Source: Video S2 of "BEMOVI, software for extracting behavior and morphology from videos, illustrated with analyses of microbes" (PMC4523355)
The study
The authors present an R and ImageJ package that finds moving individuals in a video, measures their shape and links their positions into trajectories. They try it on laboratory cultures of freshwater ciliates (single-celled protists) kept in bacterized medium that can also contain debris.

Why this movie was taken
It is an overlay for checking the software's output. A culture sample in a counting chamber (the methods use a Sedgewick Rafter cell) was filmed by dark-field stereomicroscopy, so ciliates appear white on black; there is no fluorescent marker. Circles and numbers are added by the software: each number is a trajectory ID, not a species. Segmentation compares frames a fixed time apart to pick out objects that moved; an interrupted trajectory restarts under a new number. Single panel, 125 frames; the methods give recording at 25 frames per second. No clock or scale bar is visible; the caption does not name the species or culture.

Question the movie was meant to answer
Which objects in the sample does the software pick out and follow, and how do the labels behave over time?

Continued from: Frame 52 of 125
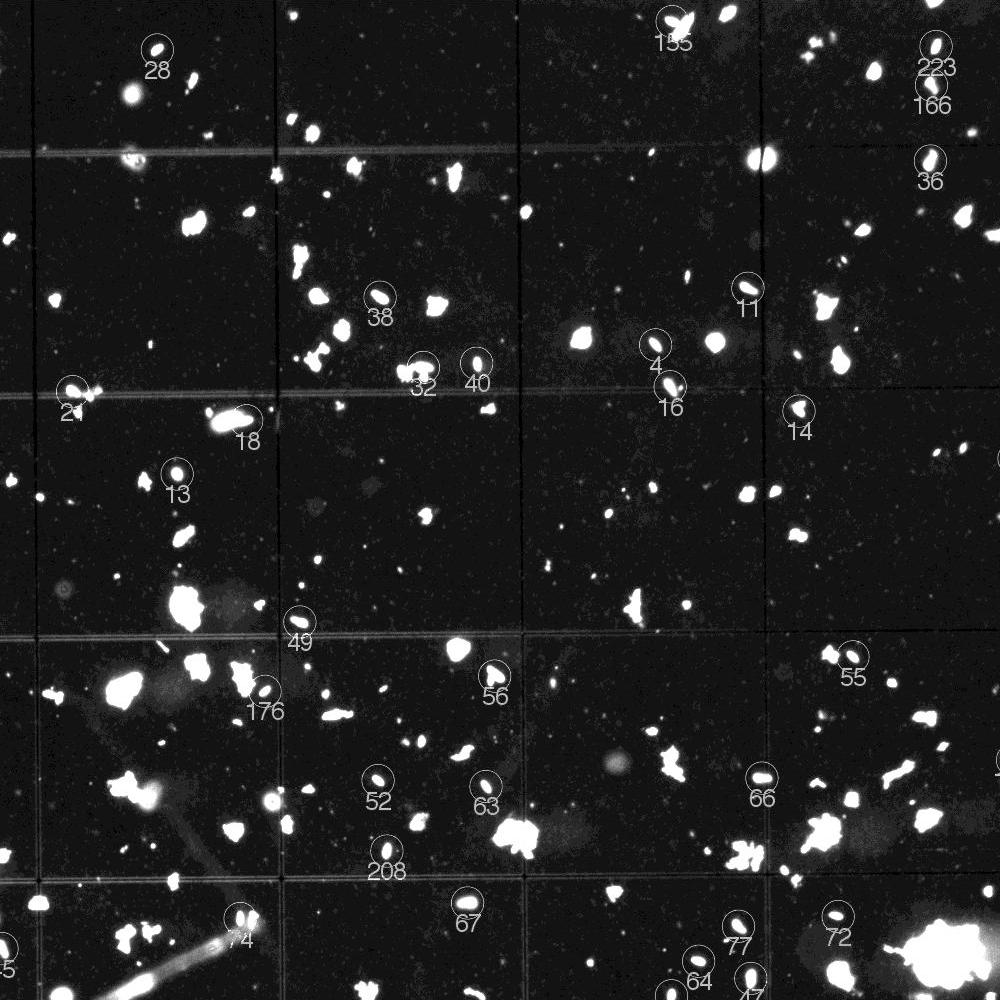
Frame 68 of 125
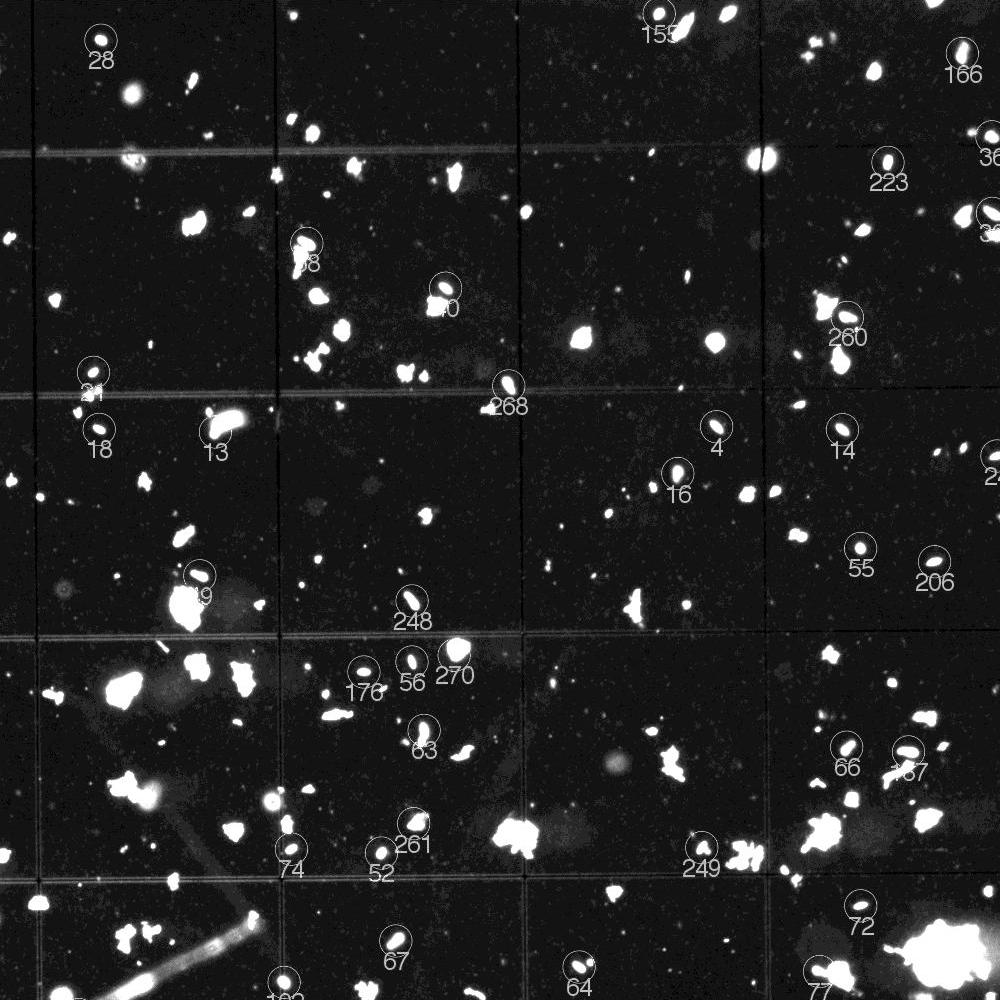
The ciliates keep swimming through close encounters, and cells meeting head-on leave without visible rebound or pairing. Cells 178 and 56 separate within 0.12 s. The larger crosses the round body and emerges as 248, which its size identifies as the old 56; the body is briefly marked 270. The smaller heads the opposite way past upward-swimming 63 and then 208. Their smooth paths suggest the labels swapped at each meeting: present 56 is probably the old 63, present 63 the old 208, and 261 the cell from the pair. The reversal implied for 63 is therefore probably false.

The merger at 21 also resolves: a cell leaves as 243 at about 1.25 mm/s on a 1 mm grid, matching 59, while 21 still creeps.

Real about-faces occur in open water. Cell 28 halts and doubles back with a wide swing of its axis, and 21 reverses its slow heading. Cell 32, renumbered 268, slows and swings its axis from crosswise to steep. Reorientation therefore need not be triggered by debris. Cells 4 and 16 run close together, then veer apart; contact or independent steering could explain this.

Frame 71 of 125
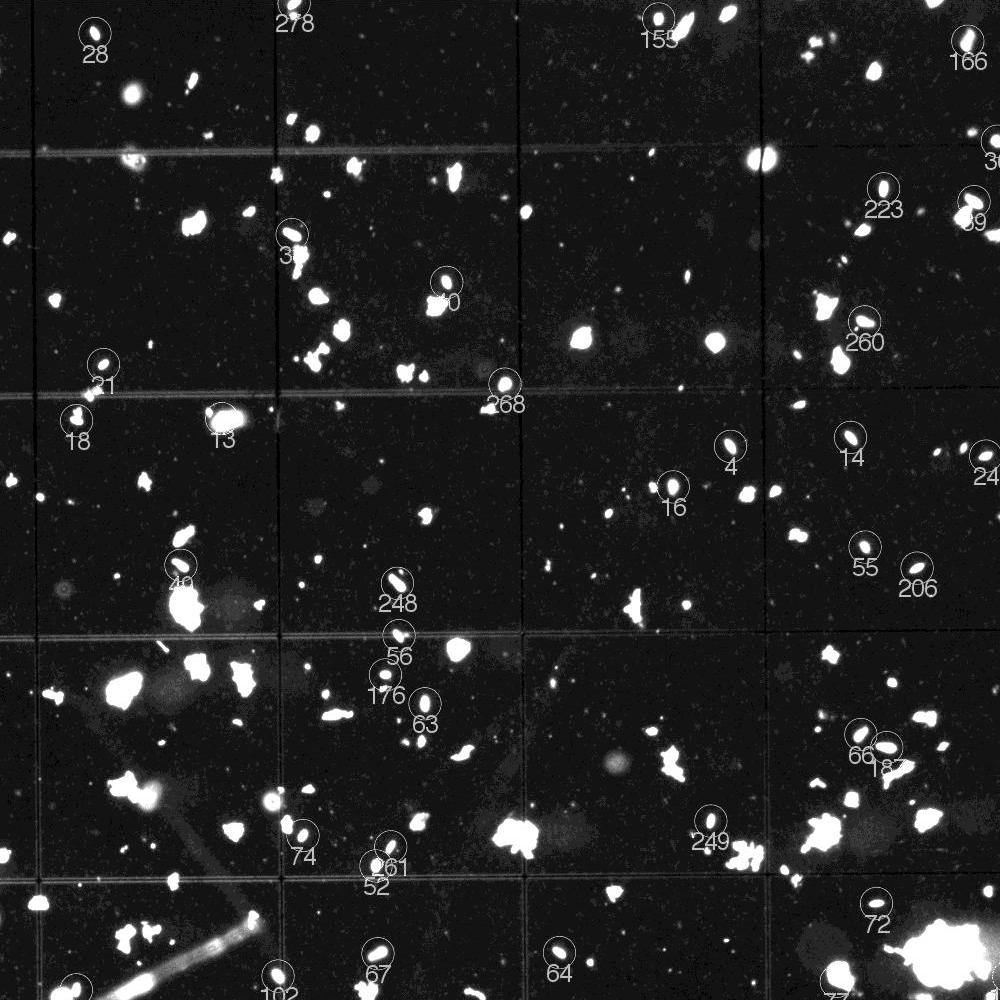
The ciliates keep two kinds of movement going side by side: sustained cruising, and slow reorientation in which the axis swings with little gain in distance. In 0.12 s, cell 268 moves only about 4 pixels and shortens from a steep oval to a rounder one, so its pivot probably includes tilting in depth. Cell 40, beside a clump, and cell 28, in open water, also swing their axes while gaining only 6–9 pixels. None visibly backs up, so uneven ciliary thrust would explain them as well as a reversal. Cell 55 creeps and goes from round to oblong, probably levelling out.

Cells 56 and 63 both hold their upward course at about 0.9 mm/s on a 1 mm grid, while 261 leaves its clump the opposite way at about 1.1 mm/s and closes on 52. These steady headings support the label-swap reading over a reversal of 63. Label 270 vanishes while its body stays, as expected of a false pick-up. Cell 21 speeds up to about 0.4 mm/s, so its creeping was temporary.

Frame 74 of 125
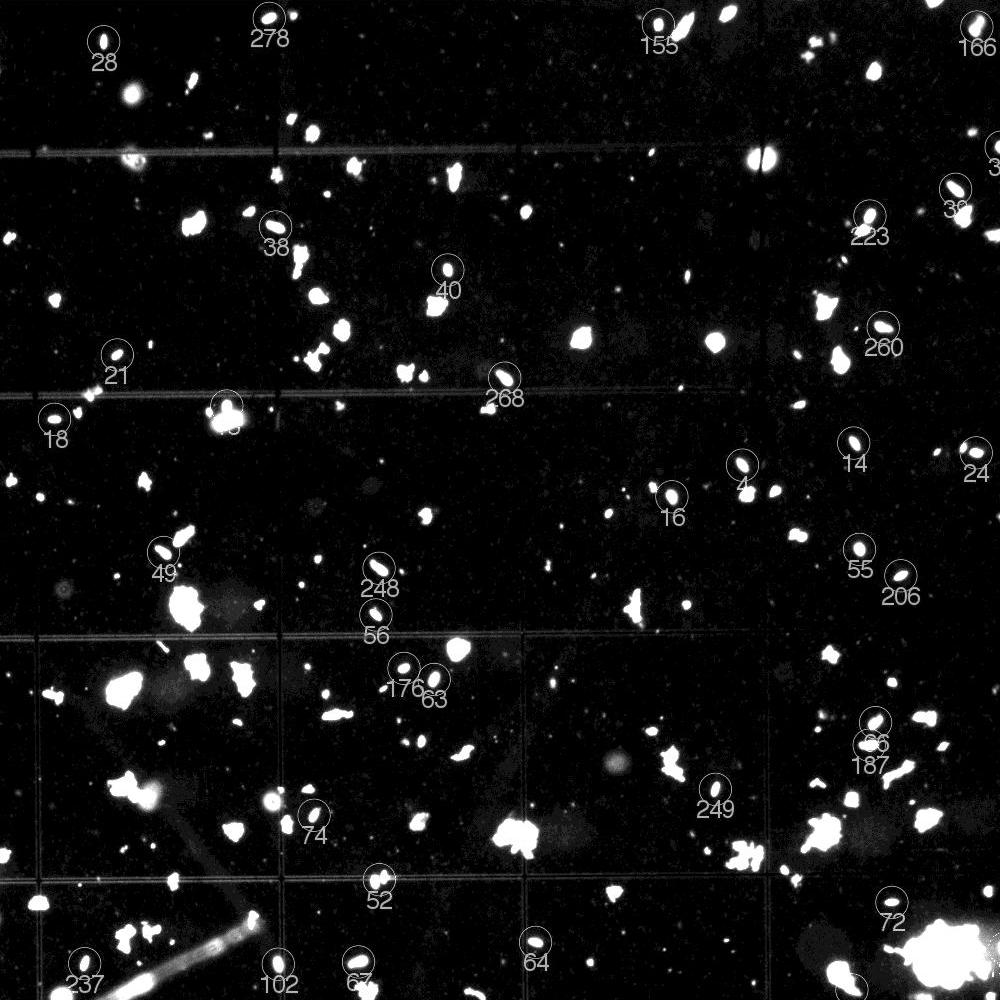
Propulsion and reorientation continue, and close meetings still produce no visible avoiding reaction. Cells 66 and 187 slip past each other on opposite headings, each keeping its axis and about 0.6 mm/s (taking the grid as 1 mm), so the near-contact triggered neither a stop nor a reversal. Fast cell 261 overtakes 52 and lies against it under one number; two bodies remain distinguishable, so loss of 261 is a tracking merger, and the contact is too new to call pairing.

In open water, by contrast, cell 28 doubles back. It drops about a body length down its approach, starting before its upright axis has swung much, which is the best sign yet of a brief ciliary reversal. Cell 268 swings about 100° further in the same sense while slipping some 30 µm back, so it is pivoting through a wide arc, probably with some tilt in depth. Cell 55 rounds up and also starts back the way it came.

Cell 21 now reaches nearly 0.6 mm/s, regaining thrust after its slow turn. Cell 56 veers sideways behind 248, and 63 also bends its course, so their headings are less fixed than they seemed. Cell 13 edges out from behind or above its clump.

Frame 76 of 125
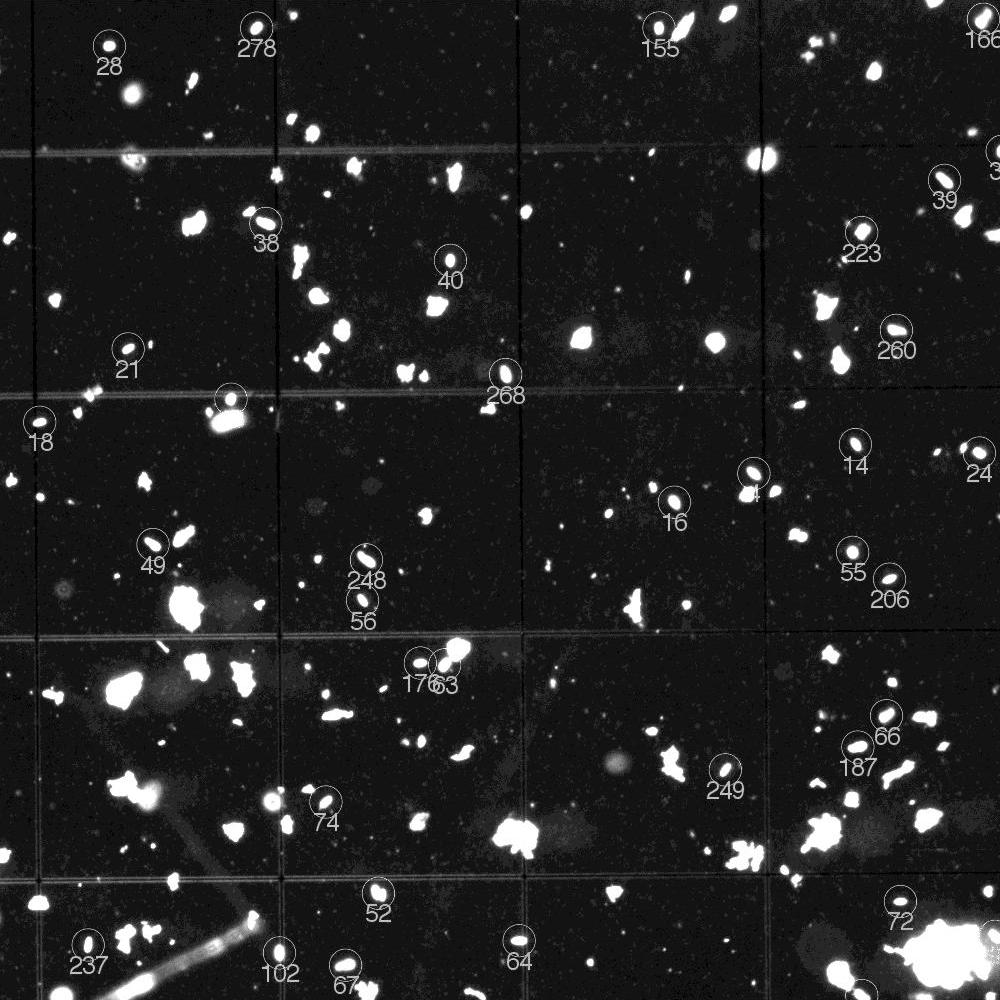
Turning ciliates continue to reorient while the cruising cells keep swimming. In 0.08 s, cell 28 swings its axis almost a right angle, from upright to crosswise, while still moving in its reversed direction. Retreat first and pivot second is the sequence of an avoiding reaction, here with no obstacle in contact; in Paramecium such reactions can arise spontaneously (PMC10206458). Cell 268 keeps swinging in the same sense with little advance, so it is making one long pivot rather than settling on its earlier oblique heading.

Other cells show thrust surviving a turn: 249 bends its axis at about 1.1 mm/s on a 1 mm grid, and 74, once slow beside the fibre, now makes about 0.9. Cell 13 moves clear of its clump, so it was not attached there.

Cells 66 and 187 separate on their original headings, confirming a passing encounter. The pair under 52 advances together and merges into a more compact outline, favouring overlap, though contact is still possible. Cell 63 touches the round body without slowing, with 176 close behind.

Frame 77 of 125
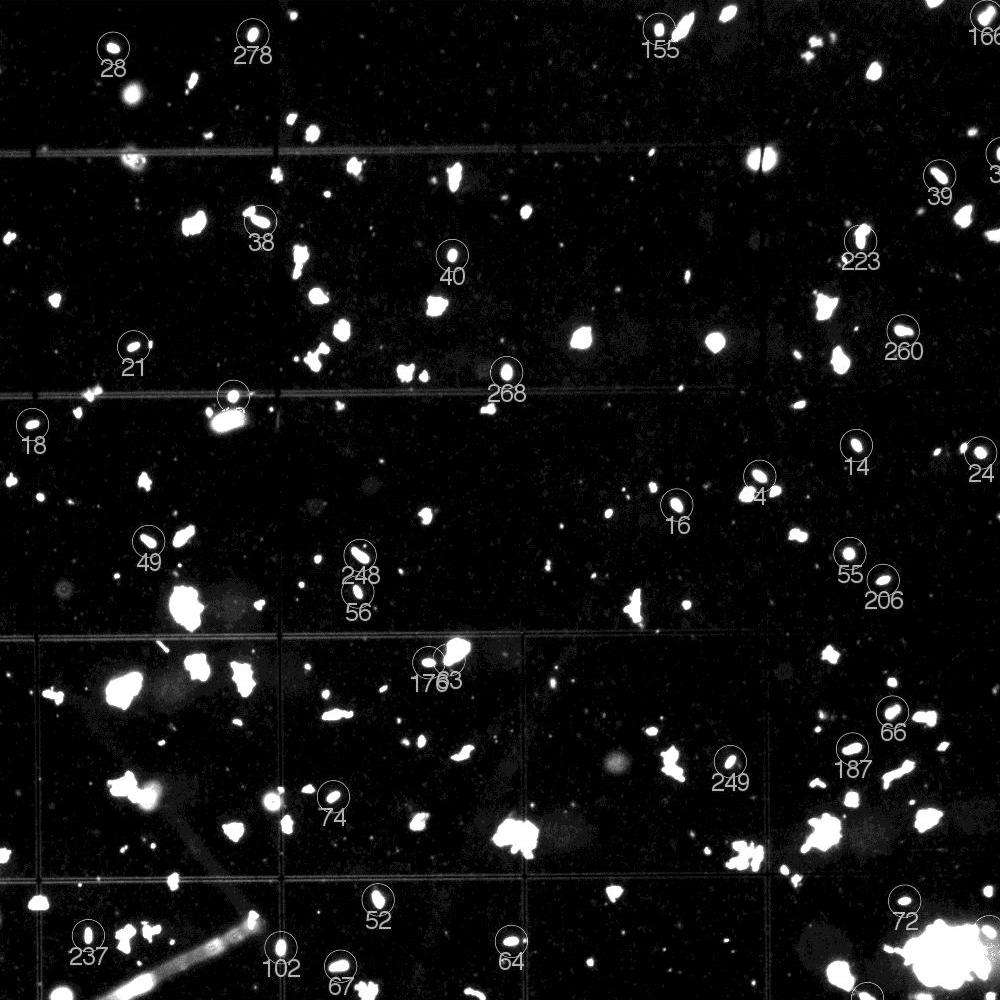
Over just 0.04 s the ciliates carry on as before, but the two cells under 52 now settle whether they can be side by side. Their notched outline closes into a single narrow oval about as wide as one cell, while they keep moving along its axis. Two cells cannot share that space in one plane, so one is probably passing above the other, and pairing looks less likely.

Cell 63 has begun to merge with the round body and 176 closes in behind at about 0.8 mm/s (1 mm grid), so the obstacle has not yet made either back up. Cell 223 starts to protrude from a fixed body, as though crossing it.

Cell 24 scarcely moves and looks rounder, probably tilting in depth. It need not be the early fast swimmer: that cell left at the edge of the field, and this one came in there later under the same number. Cell 268 reaches upright almost in place, having now swung through about 180° of axis in the same sense since it stalled, so it has nearly turned about.

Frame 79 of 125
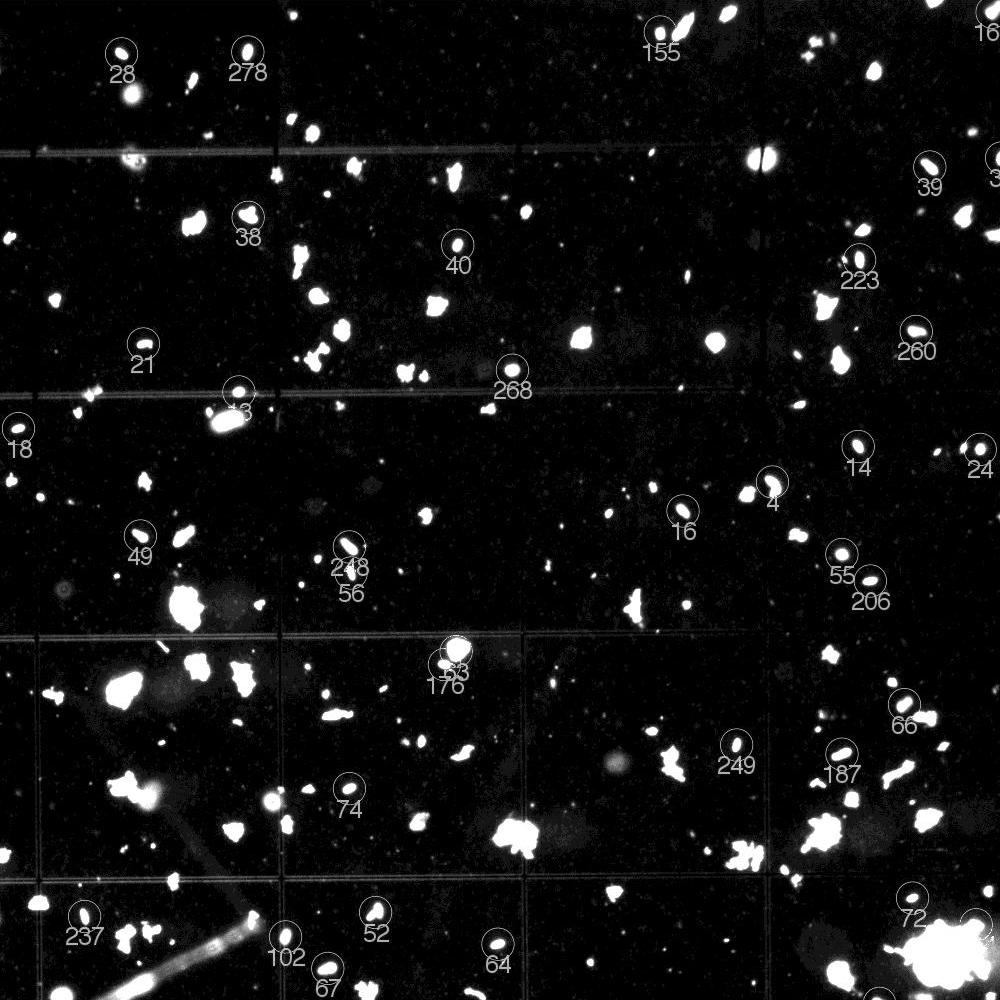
Cells that run onto stationary bodies keep their propulsion, and over 0.08 s one passage completes. Cell 223 comes clear of its fixed body, which stays behind, at about 1 mm/s (1 mm grid), so the overlap neither held it nor triggered a visible reversal. Cells 38, 4 and 21 are now merging with small particles at their existing pace, and 176 reaches the round body without slowing. Cell 63 has vanished into that body's outline, so its label no longer tells us whether it is still swimming.

The narrow oval under 52 becomes notched again while still advancing. That fits two cells sliding over one another at different depths and argues further against stable pairing.

Cell 56 swims faster than 248 (about 1.0 against 0.7 mm/s) and closes the gap between them, probably by chance convergence. Cell 268 swings another 80° in the same sense, from upright to crosswise, and starts to gain ground sideways, so its long pivot is giving way to forward thrust. Cell 24 remains nearly stationary and round.

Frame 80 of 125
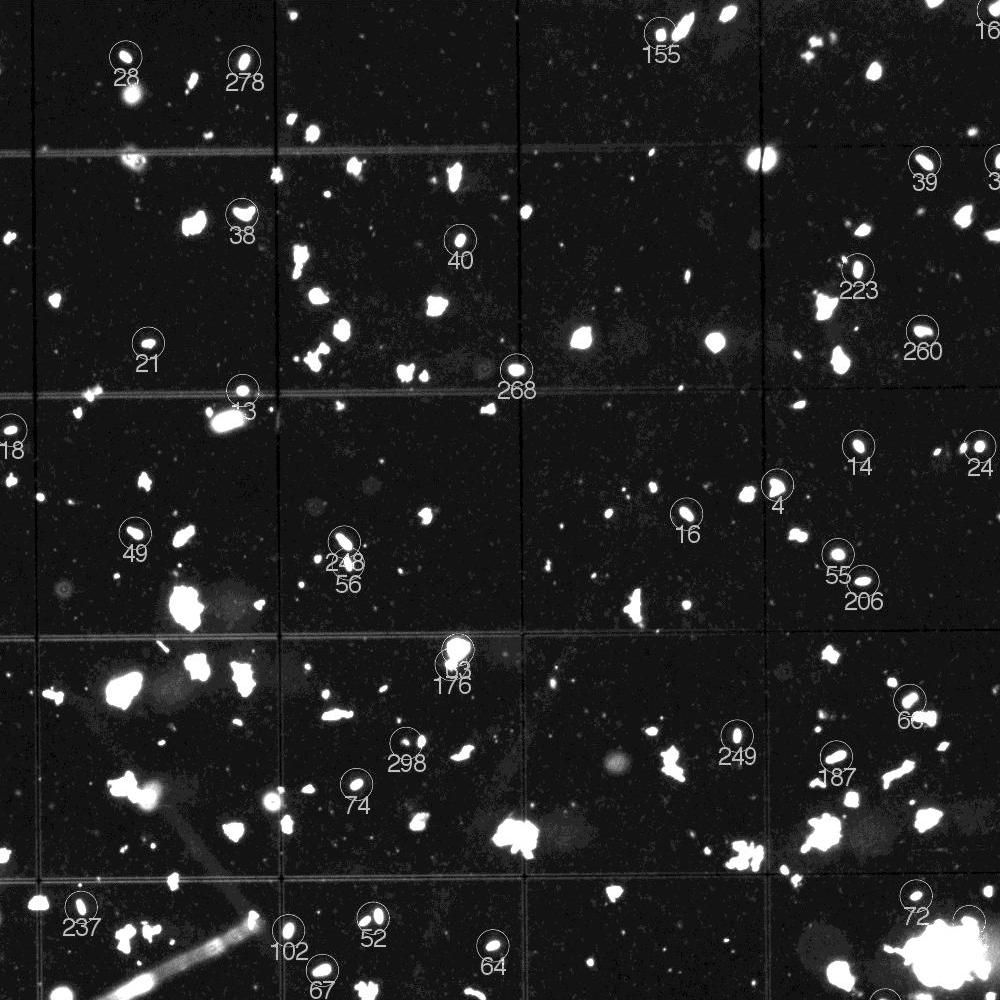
The crossing under 52 is ending: its two cells now show as separate bodies, with a dark gap and different axes, just 0.04 s after forming one notched outline. Mating ciliates stay joined for far longer, so this was a brief passage, probably at different depths, even though one number still covers both cells.

Cell 268 has turned crosswise and moves about 4 pixels along that axis, or 0.4 mm/s on a 1 mm grid. It may be regaining forward thrust after its long pivot, but one step is too short to be sure. Cell 24 and the cell now labelled 14 barely move. Cell 176 merges with the round body at undiminished speed, while 38 stretches the outline of its particle as it slides across. Cell 56 still closes on 248, and neither turns away.

New label 298 marks a tiny speck that was already there and has not moved. It shows no swimming, and no ciliate touches it. Cell 74 is heading toward it, and earlier labels on still bodies, such as 156 and 195, came about a third of a second before a swimmer arrived, as comparison between frames a fixed time apart could produce.

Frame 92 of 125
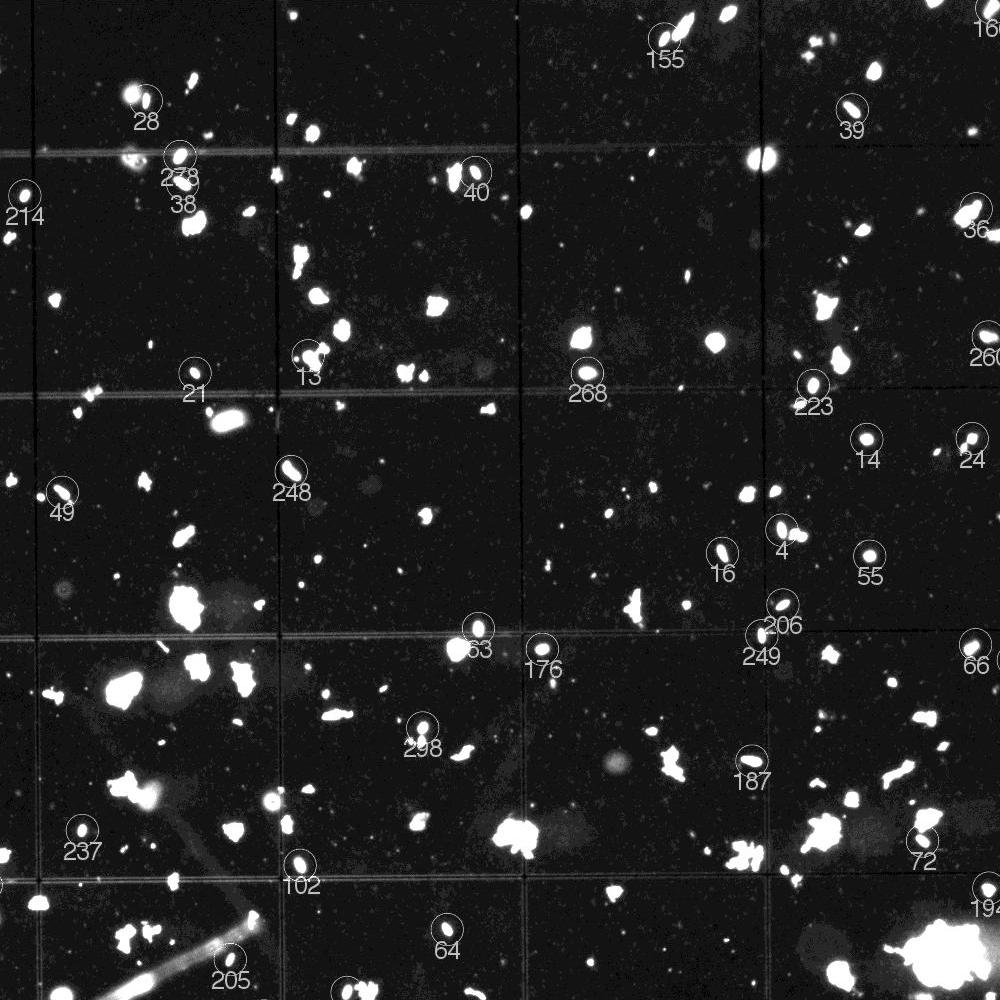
Cell 268 has recovered forward propulsion after its pivot: it runs steadily along its axis at about 0.6 mm/s (1 mm grid), so that was a temporary reorientation. Cells 14 and 24 still barely advance.

Cell 55 changes course again. It drifts slowly toward the side 206 is heading for, then, as 206 passes within about a body length, swings its axis and moves back the other way at about 0.5 mm/s. An avoiding reaction to contact or disturbed water would fit, but 55 had already reversed once when 206 was several body lengths away, so a spontaneous turn is at least as likely; 206 holds its course.

Two cells leave the round body on diverging paths. The one labelled 176 swims off at about 0.7 mm/s, while "63" creeps beside it, so at least one has slowed; their labels may have swapped. Cells 4, 21, 38 and 223 clear fixed bodies without displacing them.

Cells 248 and 56, a large and a small cell, advance under one number in a notched outline, still too briefly to call pairing. Swimming cell 74 has reached the speck and taken over label 298, so that label too came shortly before a swimmer.

